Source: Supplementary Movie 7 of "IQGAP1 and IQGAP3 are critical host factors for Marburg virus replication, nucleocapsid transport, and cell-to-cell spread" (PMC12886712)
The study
The authors use CRISPR/Cas9 to make human hepatoma (Huh-7) cell clones lacking IQGAP1, IQGAP3, both, or all three IQGAP proteins, infect them with Marburg virus, and examine several steps of the viral life cycle.

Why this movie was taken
It belongs to a set of five (Movies 6 to 10) made to track viral nucleocapsids in control and knockout clones. The caption does not name the clone; if the set follows the paper's usual order (control first), this is the IQGAP1 knockout, but that is unsure. Cells were infected with recombinant virus expressing VP30-GFP (green), which labels nucleocapsids (particles about 1 µm long, dimmer signal) and the viral inclusion bodies (very bright signal) where nucleocapsids are formed. Single panel, live fluorescence microscopy with a 63x oil objective, 48 h after infection; one frame every 500 ms for 100 s (200 frames). No scale bar or clock is printed.

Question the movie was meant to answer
How do the nucleocapsids move inside these infected cells, how fast and how far, and does this differ between regions of the cell?

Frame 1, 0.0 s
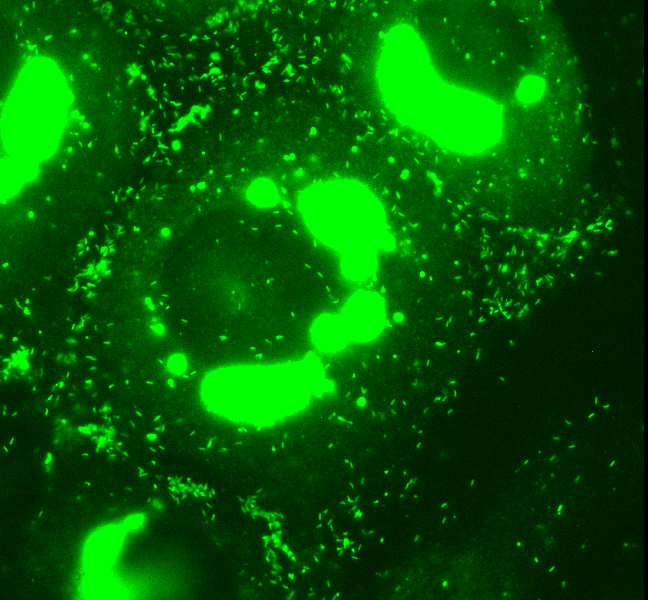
These Huh-7 hepatoma cells are well into Marburg virus infection, making nucleocapsids and distributing them through the cytoplasm. A nucleocapsid is the viral RNA genome packed in a helix of NP with VP35, VP24, VP30 and L, so VP30-GFP marks both finished rods and the inclusion bodies that form them. In earlier work, Marburg nucleocapsids left the inclusions and travelled by actin polymerization toward the plasma membrane, where VP40 drives budding, often along filopodia; for the related Ebola virus, Arp2/3 builds pulsing actin tails behind moving nucleocapsid-like structures (PMC7407605). IQGAP1, a scaffold that links actin regulators, was found at the rear of moving Marburg nucleocapsids (PMC4199773). This clone may lack it, though the caption does not say, so the test is whether the rods still travel fast and far, and equally in all regions.

At 48 h, the central cell holds several large inclusions curving around its dim nucleus, with small round ones nearby; their smooth, lobed outlines suggest liquid-like bodies that fuse, and saturation hides their interior. Hundreds of separate rods already fill the cytoplasm, so assembly and release have been productive. Many crowd into peripheral clusters, which could be sites of accumulation or trapping. Rods seen across the nuclear area probably lie in cytoplasm above or below it. One frame cannot show which rods are moving.

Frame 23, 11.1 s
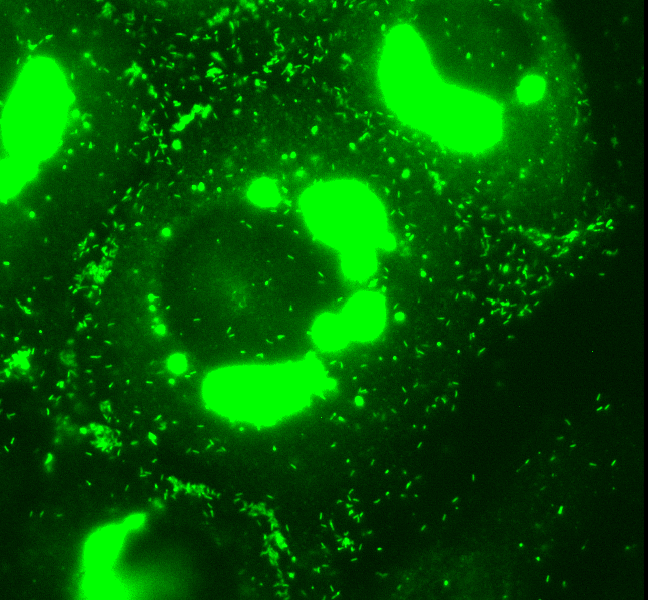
Nucleocapsid transport is active and directed, but only a minority of rods take part. In these 11 s about four in five rods shift by less than half a rod length, while roughly one in ten moves more than a full length and a few run almost straight for three to four. At about 1 µm per rod the fastest make some 0.3 µm/s, matching the roughly 0.1 to 0.5 µm/s reported for actin-driven transport (PMC6923871); such straight runs are not what diffusion gives.

Traffic goes both ways around the inclusions. Below the central cell's lower inclusion a rod runs toward the cell margin, and on the outer face of the upper inclusion a rod lying at the surface stands up at about 5 s and starts outward, just after another has moved in and merged with the rim. In the sparse neighbour one rod covers nearly three lengths.

The peripheral clusters keep their places while rods within some of them jostle, which favours local confinement there; crowding, tethering or a membrane pocket could explain it.

The large inclusions barely change, and touching lobes do not merge. Beside the nucleus, two small VP30-GFP bodies that touch at the start move apart within about 5 s, so they were separate bodies in contact.

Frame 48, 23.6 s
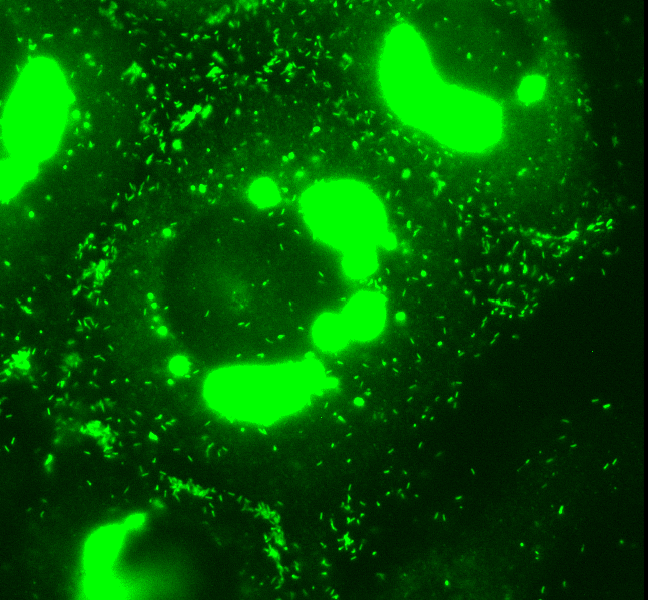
Selected nucleocapsids now sustain long runs while most rods stay put. One rod travels along the nuclear edge for about five rod lengths in this interval; another, which started below the central cell's lower inclusion, continues another three to four lengths through open cytoplasm. Persistence on this scale fits propulsion, presumably by actin, though no actin is labelled. Other rods turn or shift by less than half a length.

Two rods head away from inclusion surfaces: the one at the upper inclusion continues outward, about three lengths farther by 23.6 s, and one that came into view beside a smaller inclusion at about 8 s has moved nearly four lengths clear by 20 s. Both are compatible with release, but the glare hides whether they came out of the inclusion or had only touched it. On the lower inclusion's rim a short peg swings sideways at about 13 s and resolves into a pair of slender rods lying against the surface, so nucleocapsids are docked there. The loose group of rods nearby keeps reshuffling.

The elongated clusters toward the cell edge keep their outlines while their rods jostle, although running rods could have left them in this time. In the sparse neighbour a bright rod stays put while others move, so crowding cannot be the only restraint; membrane attachment or lack of an actin tail could hold it. The large inclusions barely change.

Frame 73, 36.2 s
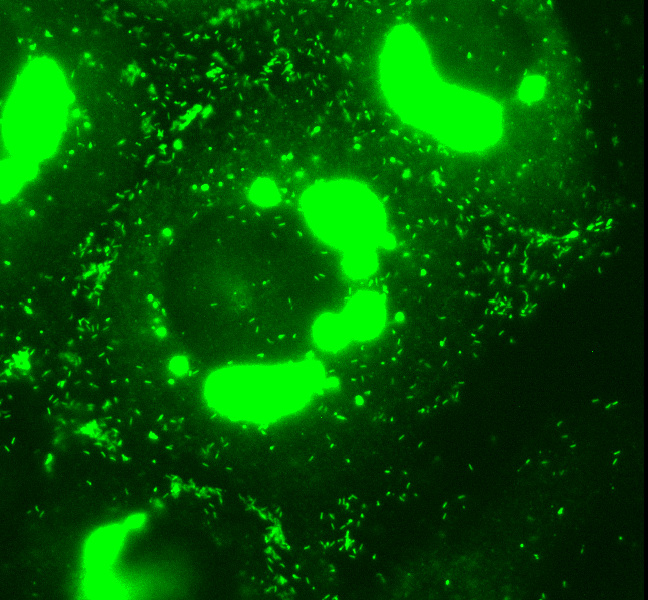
Nucleocapsids keep leaving and crossing the perinuclear cytoplasm by individual runs. From the loose group beside the large lower inclusion, one rod sets off and covers nearly four rod lengths toward the border with the lower neighbour, at about 0.3 µm/s if a rod is 1 µm. Along the nuclear edge two rods now travel in opposite directions: the one described earlier heads toward a small round inclusion, while another moves off from the edge of that inclusion from about 29 s. Transport there has no common direction, which fits rods that each carry their own propulsion better than a bulk flow. In the sparse neighbour one rod advances about three lengths while the same bright rod stays put.

Confinement in the clusters is dynamic: rods keep changing arrangement within fixed territories. In the arc between the central cell and the neighbour whose inclusion lies below it, one strand is a thin, slanting file at 36.2 s, but such shapes alter from second to second. Weak contacts or a confining pocket could produce this; a solid aggregate would not. The arc probably follows a cell border, but no membrane is labelled.

The two small inclusions beside the nucleus come back into contact at about 30 s without fusing, and the large ones hold their shape. The slender rods on the lower inclusion's rim stay docked.

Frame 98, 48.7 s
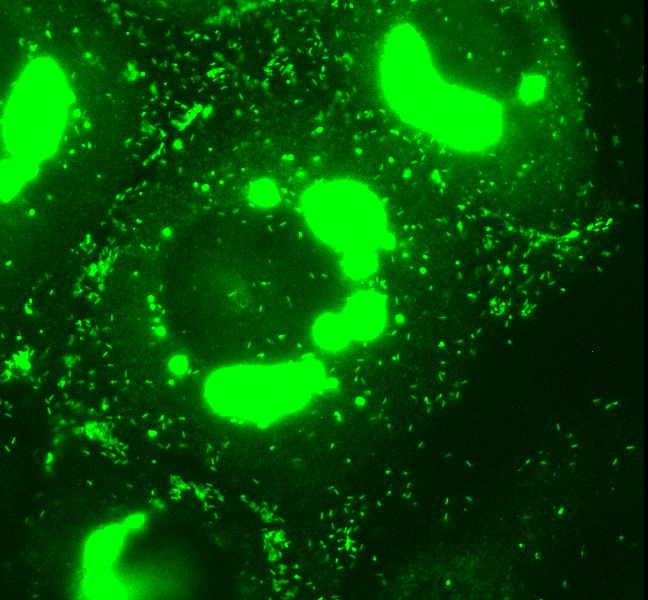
Nucleocapsids continue to separate into runners and confined rods. The rod that left the loose group covers a further four rod lengths in this interval, running through open cytoplasm just inside the border with the lower neighbour and reaching about 0.3 µm/s. Another rod rounds the side of the lower inclusion toward the cell margin, and a rod travels across the nuclear area, as it could in the thin cytoplasm above or below the nucleus. Two rods in the sparse neighbour advance by about two lengths each, while the bright one there stays put.

The clusters show weak, reversible cohesion. Along the arc between the central cell and its lower neighbour, a gap opens at 41.7 s, closes within about a second, then reopens and stays wide from about 46 s, leaving an upper and a lower group. The cluster between the inclusion and the left-hand periphery also spreads enough for single rods to stand out. Rods that separate here stay nearby, so this loosening is not export; diffusion within a crowded pocket explains it as well as short actin pushes.

The large inclusions keep their shape, and the docked rods on the lower one's rim blend into its outline by about 42 s, perhaps lying flatter against it. The small ones beside the nucleus only jiggle.

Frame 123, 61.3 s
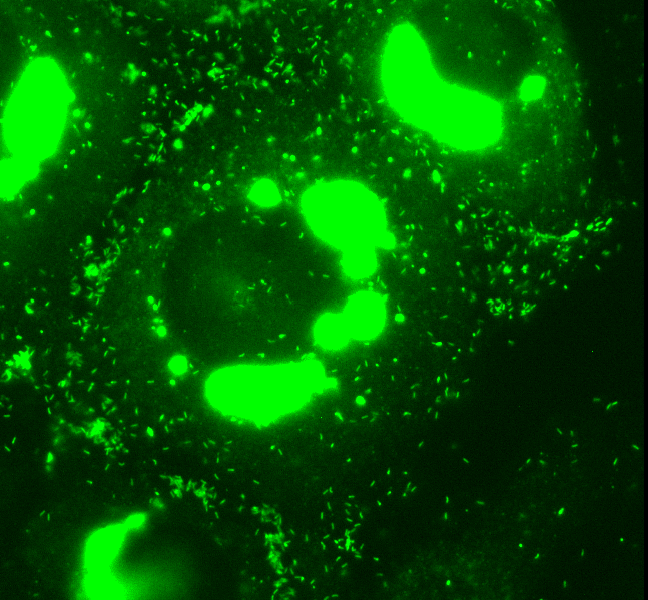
Nucleocapsid transport proves to be stop-and-go. The rod that had been running below the lower inclusion halts near the border and makes almost no net progress for this whole interval, while another, rounding that inclusion, speeds up and covers nearly four rod lengths. Other rods run toward and away from the nucleus as well as along its edge. For Ebola nucleocapsid-like structures, actin tails come in pulses (PMC7407605), so intermittent actin growth is a likely cause of such pauses, though a local obstacle would look the same.

The loose clusters do not show these runs. The arc's gap by the lower neighbour closes by about 55 s and its rods touch again, so that parting was temporary. The cluster between the large inclusion and the left-hand periphery shows single rods at about 59 s and a compact bright knot at 61.3 s, a quick rearrangement or overlap of rods in depth. Rods in both change pose from frame to frame yet keep to their territory.

Not all clusters are this fluid. A spiky clump farther out at the left-hand periphery keeps nearly the same outline, so its rods are probably bound together or to a fixed structure, perhaps membrane. In the sparse neighbour one or two rods advance by about two lengths while several barely move. The inclusions hold their shape.

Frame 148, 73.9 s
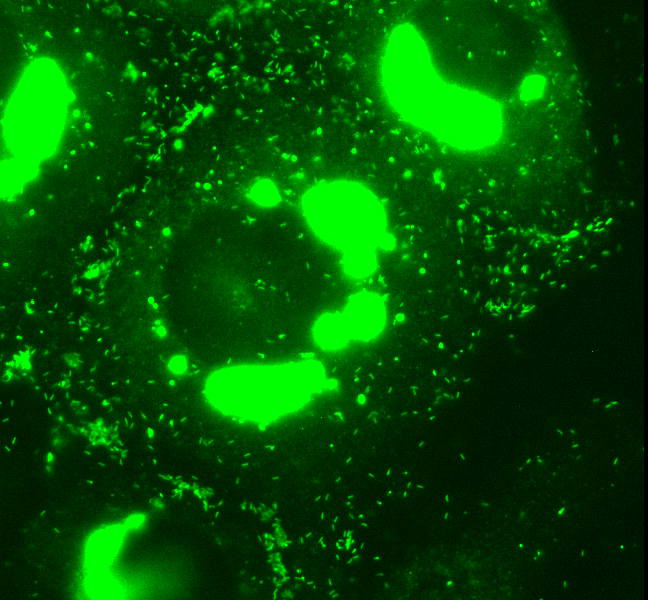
Nucleocapsids keep crossing the cytoplasm individually, in no shared direction. The longest run of this interval, more than five rod lengths at about 0.4 µm/s, passes beside the nucleus, and the rod that had paused near the lower neighbour's border moves on by about three lengths. In the sparse neighbour almost nothing advances by more than a rod length, so runs there have become rare although its rods still turn; fewer actin tails or firmer attachment could explain that.

Clusters keep remodelling within seconds. The compact knot between the large inclusion and the left-hand periphery has loosened by 63.3 s, shows a gap among its rods at about 66 s, then regathers into a broader mass, so it was a passing arrangement rather than progressive aggregation. Along the arc above the lower neighbour's inclusion, rods also bunch and string out again. Weak contacts in a confined pocket would explain this reversibility; VP30-GFP alone cannot separate diffusion from short actin pushes there. The spiky peripheral clump again holds its shape.

At the lower rim of the large inclusion, where slender rods lay docked earlier, a small VP30-GFP projection becomes distinct again from about 67 s. It is probably a docked nucleocapsid changing angle, and it has not detached, so release there remains unproven.

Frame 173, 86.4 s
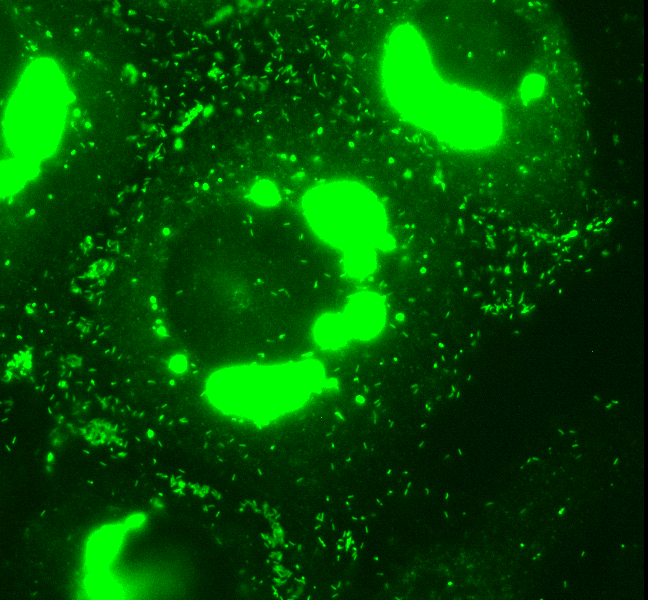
Nucleocapsids go on running in several directions at once, so the central cell redistributes rods without a single outward stream. The rod below the lower inclusion, moving again after its pause, covers more than three rod lengths along the border; the one that rounded that inclusion adds nearly four; another near the margin adds about four. The rod followed along the nuclear edge reaches a small round inclusion at about 81 s and is lost in its glare, an example of travel toward an inclusion rather than from it.

Inside the loose clusters nucleocapsids exchange neighbours without leaving as a group. On the left side of the nucleus, a dense bright knot opens into a looser ring of rods. The cluster between the large inclusion and the periphery rounds up as the rods trailing from it thin out, and the arc beside the lower neighbour redraws itself into a curved file. These opposite changes at the same time argue against a focus drift alone.

The projection on the large inclusion's lower rim alternates between a slender peg, at about 76 to 84 s, and a blunter point at 86 s, as a docked rod would if it swung against the surface; a small bulge of inclusion material is less likely but not excluded. It stays attached.

The spiky peripheral clump and the bright rod in the sparse neighbour still hold their places, so firm attachment seems long-lived.

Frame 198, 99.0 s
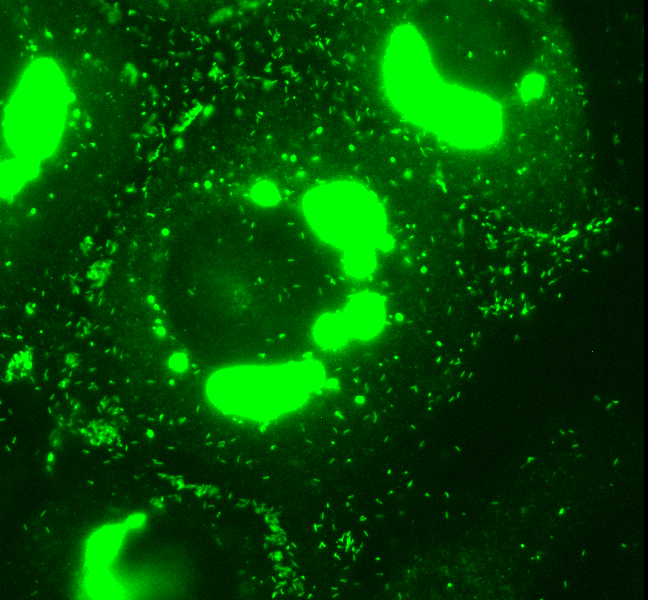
Nucleocapsids end the recording still dividing between runners and confined rods. In these last 12 s rods run three to four rod lengths beside the nucleus, along its edge and near the cell margin. One has come from the cytoplasm under the lower inclusion to the edge of the left-hand cluster, so that cluster can be approached by single rods even though it does not disperse. Over the whole recording, runs toward the nucleus are about as common as runs away from it, and about half go more or less around it, so vigorous transport need not add up to visible net export.

The loose clusters still remodel reversibly. The rods left of the nucleus regain a bright knot with a ring beside it, while the file above the lower neighbour's inclusion stretches thinner along the probable cell border. The spiky peripheral clump and the bright rod in the sparse neighbour stay put, consistent with firmer attachment there.

The projection on the large inclusion's lower rim is slender for most of this time and looks rod-like, but remains attached, so it fits a docked nucleocapsid without showing release.

Runs this long answer whether rods can travel far; only comparison with an identified control could tie their speed or number to IQGAP1.

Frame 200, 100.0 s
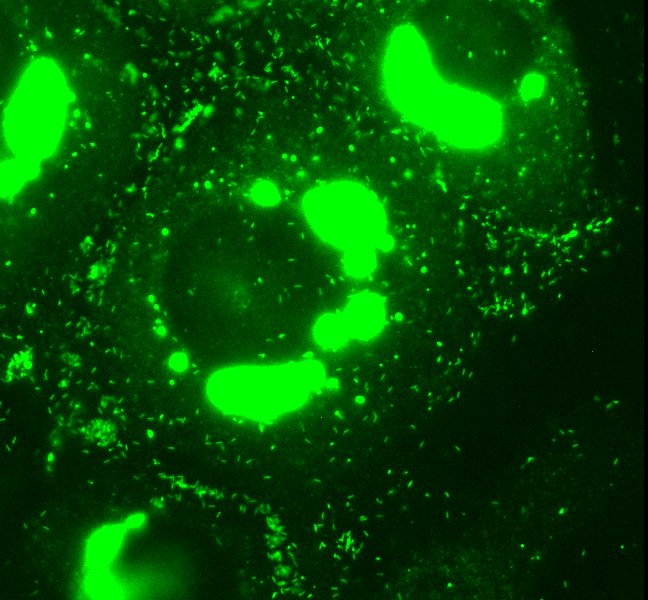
Nucleocapsids inside the loose clusters rearrange within a single second. The arc above the lower neighbour's inclusion goes from a nearly continuous file at 99.0 s to separate groups with a gap at its bend by 100.0 s. The cluster between the inclusion and the left-hand periphery stays rounded, while the knot left of the nucleus draws in and brightens. The knots, rings and files are therefore snapshots of quick jostling, not slow stages of assembly.

This motion differs from transport. Running rods advance only about 0.1 to 0.2 µm in a second, a fraction of their length, but keep their heading; rods in the loose clusters change pose more than that within half a second, yet stay in their territory. Rapid bounded motion without progress suggests thermal jostling of loosely held rods, perhaps in a fluid-filled pocket, more than actin propulsion. The spiky clump and the bright rod of the sparse neighbour hardly change even over this step, so they are held far more firmly.

The inclusions are unchanged and the projection stays attached. The recording ends with clear individual transport, but no nucleocapsid proven to emerge from an inclusion or to leave the cell.

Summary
Marburg nucleocapsids, made in inclusion bodies, must cross the cytoplasm to bud at the plasma membrane; earlier work attributes this transport to actin polymerization. At 0 s, 48 h after infection, hundreds of VP30-GFP rods already lie outside the inclusions. Throughout the recording three behaviours coexist. A minority of rods make long, directed, stop-and-go runs: one leaves the loose group below the lower inclusion at about 23 s, pauses near the border from about 49 to 61 s, then runs on, ending about 16 rod lengths away. Rods in loose clusters jostle within half a second but keep their territories; the arc by the lower neighbour parts at 46–51 s, closes by 55 s and parts again at 100 s. Other rods, including a spiky clump and a bright rod in the sparse neighbour, hardly move. Rods run away from, toward and around the nucleus. The large inclusions barely change; a few rods move off from inclusion surfaces (from 5, 8 and 29 s), but the glare hides whether they emerged there, and rods docked on one rim never detach.

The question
The movie answers speed and distance approximately, using the roughly 1 µm rods as a ruler. Rods that ended more than about three lengths from their start moved at a median of about 0.13 µm/s (most 0.05–0.23), with bursts of 0.3–0.4, in line with the 0.1–0.5 µm/s reported before (PMC6923871). The longest net runs were 14–16 µm in 73–77 s, cut off by the end of the movie, close to the 16 µm mean trajectory reported for wild-type virus (PMC4199773). Of about 300 rods followed for nearly the whole movie, some 55% ended within half a length of where they began and 12% more than two lengths away. Regions differ: over 20 s, about 23% of rods in the open cytoplasm below the lower inclusion moved more than two lengths, 10% over the nucleus, 5% in the sparse neighbour, 4% in the dense upper field, and none in the left-hand or spiky clusters. Rods in crowds are less surely followed. Movies 6, 8 and 9 of the set, measured the same way, gave overlapping speeds and similar or fewer long-moving rods (7%, 7% and 3%, against 7.5% here). If this clone lacks IQGAP1, that protein is not essential for long-distance runs; but the clone is unconfirmed and each movie shows one field, so no effect can be claimed or excluded.

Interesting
First, the mobile clusters may include budded virions trapped between cells or in membrane pockets, since VP30-GFP would also mark nucleocapsids inside virions. Their fast, bounded jostling fits, but confidence is low. Membrane dye, surface glycoprotein staining without permeabilization and electron microscopy would test this; jostling that survives actin inhibition while runs stop would favour diffusion.

Second, nearly immobile rods sit near mobile ones, and single runners can pause for more than 10 s and resume. The contrast is certain, its cause is not: pulsed actin tails, membrane docking, or adhesion outside the cell could explain it. Simultaneous imaging of actin, VP40 and membrane, including in TIRF, would help.

Third, inclusions touch without fusing: two small ones beside the nucleus part within about 5 s and meet again repeatedly, and touching lobes of the large ones stay distinct for 100 s. That suggests viscous or gel-like material, or a barrier at the surface; the material state is a guess, because saturation hides the interior. Photobleaching and longer imaging at lower exposure could test it, and show whether docked rods are ever released.

